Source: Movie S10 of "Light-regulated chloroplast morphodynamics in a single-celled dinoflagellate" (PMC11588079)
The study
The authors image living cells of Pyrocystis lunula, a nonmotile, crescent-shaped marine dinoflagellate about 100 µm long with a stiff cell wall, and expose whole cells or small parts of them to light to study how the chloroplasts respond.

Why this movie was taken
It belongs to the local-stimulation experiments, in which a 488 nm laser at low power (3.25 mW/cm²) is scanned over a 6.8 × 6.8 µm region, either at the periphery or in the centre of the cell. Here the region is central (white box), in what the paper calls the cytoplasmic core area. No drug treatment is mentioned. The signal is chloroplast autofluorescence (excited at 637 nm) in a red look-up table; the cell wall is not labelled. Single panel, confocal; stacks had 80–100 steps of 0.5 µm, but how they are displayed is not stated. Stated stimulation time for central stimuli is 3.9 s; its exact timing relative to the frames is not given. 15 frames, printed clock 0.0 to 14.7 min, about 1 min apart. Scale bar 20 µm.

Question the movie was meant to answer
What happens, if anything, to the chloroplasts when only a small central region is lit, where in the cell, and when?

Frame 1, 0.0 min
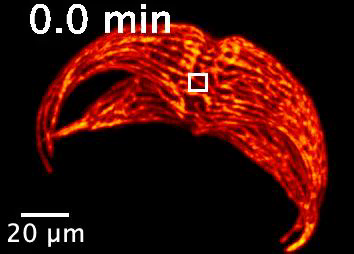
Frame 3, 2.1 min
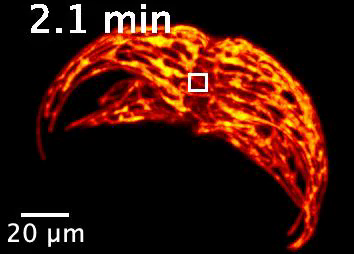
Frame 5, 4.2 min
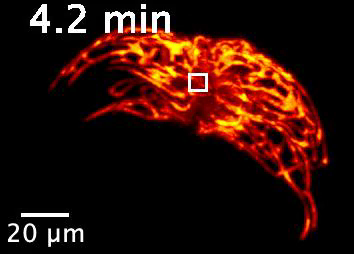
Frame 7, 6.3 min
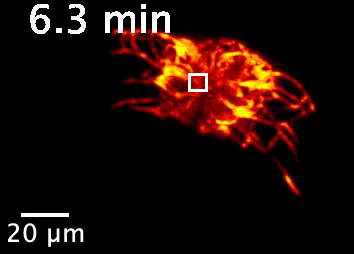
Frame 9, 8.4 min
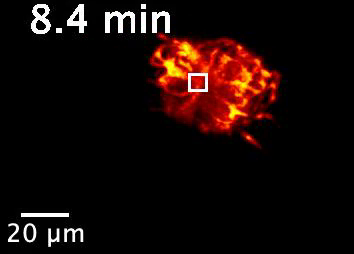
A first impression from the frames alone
Central lighting is followed by withdrawal of the whole network from both horns. Frames: the box covers 6.8 µm of core, yet plastids well outside it coarsen by 2.1 min, horns are largely empty by 6.3 min and one mass remains by 10.5 min. Stated stimulus duration is 3.9 s, so if it came near the start, the response lasts far longer than the light. Inference: the core may act as a hub from which a signal, or mechanical tension, reaches both arms. In the companion movie with a peripheral box, the unlit horn stayed extended, which hints that stimulus position decides the extent. Stimulus timing and an unstimulated cell are missing.

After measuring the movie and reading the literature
Lighting the cell's centre collapses both chloroplast arms
In the one cell shown, lighting a tiny spot in the middle of this crescent-shaped alga was followed within about ten minutes by withdrawal of its whole chloroplast network from both arms; the authors already report and plot this, and without an unlit control cell the cause is untested.

What is missing comes first: one centrally lit cell, no sham cell, no laser log, no stable baseline. The cause therefore rests on comparison between cells.

The observation itself is sound. In Movie S10 the chloroplast network of a Pyrocystis lunula cell withdraws from both horns into a compact mass. With a threshold scaled to each frame, the left and right halves fall to 0.35 and 0.44 of their starting area by 6.3 min, 0.25 and 0.24 by 10.5 min, and 0.22 and 0.21 at the end. Nothing bright remains beyond 50 µm from the box after 5.2 min on the left and 7.4 min on the right. Early shift is 0.05 pixel or less. Coarsening starts by frame 2, and the right horn empties about 2 min later than the left.

The companions help, unevenly. In S8, with the box near a tip, the lit half ends near 0.5 and the unlit half near 0.91, after a dip to 0.87 (0.76 at a stricter threshold). In S9 the unlit horn stays extended until the second stimulus, but its half falls to 0.56 against 0.41 for the lit half. So outlines differ in 2 of 2 peripheral movies, while area is held in 1 of 2. Whole-cell blue light collapses the network in 2 of 2 movies.

None of this is new. The paper reports that all strands move to the centre on central stimulation, shows this cell in Fig. 4B, plots both halves in Fig. 4D and proposes a spreading signal. Fig. 4D puts the first frame before the stimulus, yet area already falls across that interval.

The first reader's addition, that the response outlasts the light, is not established. Methods give 3.9 s without saying whether the pulse was repeated. The paper fits Fig. 4D with sustained light; with its time constants, one pulse reaches about 1% of plateau. Its 30 s whole-cell exposures remove 4-5% of area and recover, with some 900-1,400 times more energy by my arithmetic, though on another microscope and area measure. Repeated pulses, a larger real dose, scatter or help from the imaging laser are all simpler than a latched switch (0.1). In Arabidopsis, pulses of 2-20 s give transient avoidance.

The core as hub is inference; tension and chemistry are not separated, and I found no ordered centre-to-tip wave. The deciding checks are the laser log, a sham cell, and a genuinely single central pulse in several cells.

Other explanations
1) Pulse repeated with each stack (about 0.6 as reason for the sustained contraction; concerns duration, compatible with the main explanation). For: the paper's sustained-light fit describes Fig. 4D with R2 0.998-0.999 and no recovery to 14 min; its tau values predict about 1% of plateau after one 3.9 s pulse (the slower tau*KV of about 10 min was not included, it would slow decay but not create a large peak). Against: not stated in Methods. 2) Real local dose above the stated one, or scattered light reaching both arms (about 0.35 as contributor). For: stated figures give about 6 nJ per pulse, some 900-1,400 times less than a 30 s whole-cell exposure at 4.9-7.6 mW/cm2 (my arithmetic, 3,550 µm2 cell), which removed only 4-5% of area, roughly a tenth of the maximal brightfield response. Caveat: brightfield and confocal areas are different measures, and the paper's irradiance labels differ between legends and Table S1. Against: S8 stayed mainly one-sided with a longer exposure. 3) Imaging laser alone (about 0.15), or as a helper (not excluded). For: no sham; both halves of S9 thin; S4-type confocal cells collapse fully at a Methods value of 0.6 mW/cm2 while brightfield cells at 0.6 give a small, recovering response, although Table S1 lists 3 for Fig. 3G. Against: S8 unlit half, and S6 re-expands in red light while imaged, though less often. 4) Contraction already under way before the stimulus (about 0.15). For: Fig. 4D top falls from about 0.44 to 0.40 before the marked onset; left half 0.93 at frame 2. Against: S8's left half shows a similar first-interval drop at one threshold (0.93), so this drop may be partly display; the pulse may also fall within the interval. 5) Drift, focus or bleaching (<0.03): zero shift, strands visibly travel.

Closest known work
PMC11588079 (opened, source): the identical finding in the same cell, plotted and interpreted as a global response to local light; nothing in the core observation is left as new. PMC5014152 (opened): Arabidopsis blue pulses of 2-20 s give transient avoidance followed by accumulation, and it cites Higa and Wada 2015 (not opened) for chloroplasts staying outside a strong-light microbeam area 3-4 min after switch-off. Same: seconds of blue light move chloroplasts for minutes. Different: separate chloroplasts, transient; here a connected network goes toward the lit core and stays contracted to 14.7 min. PMC4853393 (opened, selected passages): Bryopsis-type algae gather chloroplasts at a lit site through slowed streaming; no dinoflagellate case in the passages returned. PMC5535960, PMC4911103, PMC6804469: abstract openings only. What is left beyond print is only a doubt about dose and timing, not a new biological result.

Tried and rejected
Centre-to-tip wave: frame-to-frame correlation against distance from the box gave no ordered front; the left horn beyond 60 µm changes in the first interval while the right tip waits 3-4 min. Whole-cell-light tips in S4 wait about 0.7 min, so the right-tip wait looks long, but the left horn of the same cell contradicts it. Fixed-threshold area after 10 min: lowered by dimming. S8 tip measure in a check: dominated by the core, not meaningful. S4 left and S6 distances in a check: contaminated or unscaled, replaced by a check. S9 far-area loss: overstates withdrawal, since brightened frames show the lower horn extended at 9.4 min, but the half-area fall to 0.56 stands as evidence against a strictly one-sided response. The S9 box spans about 10.7 µm on its own scale bar (my reading of), not the stated 6.8, so S9 is not an exact match. S8 intensities: background rises 0 to 23, so only areas used.

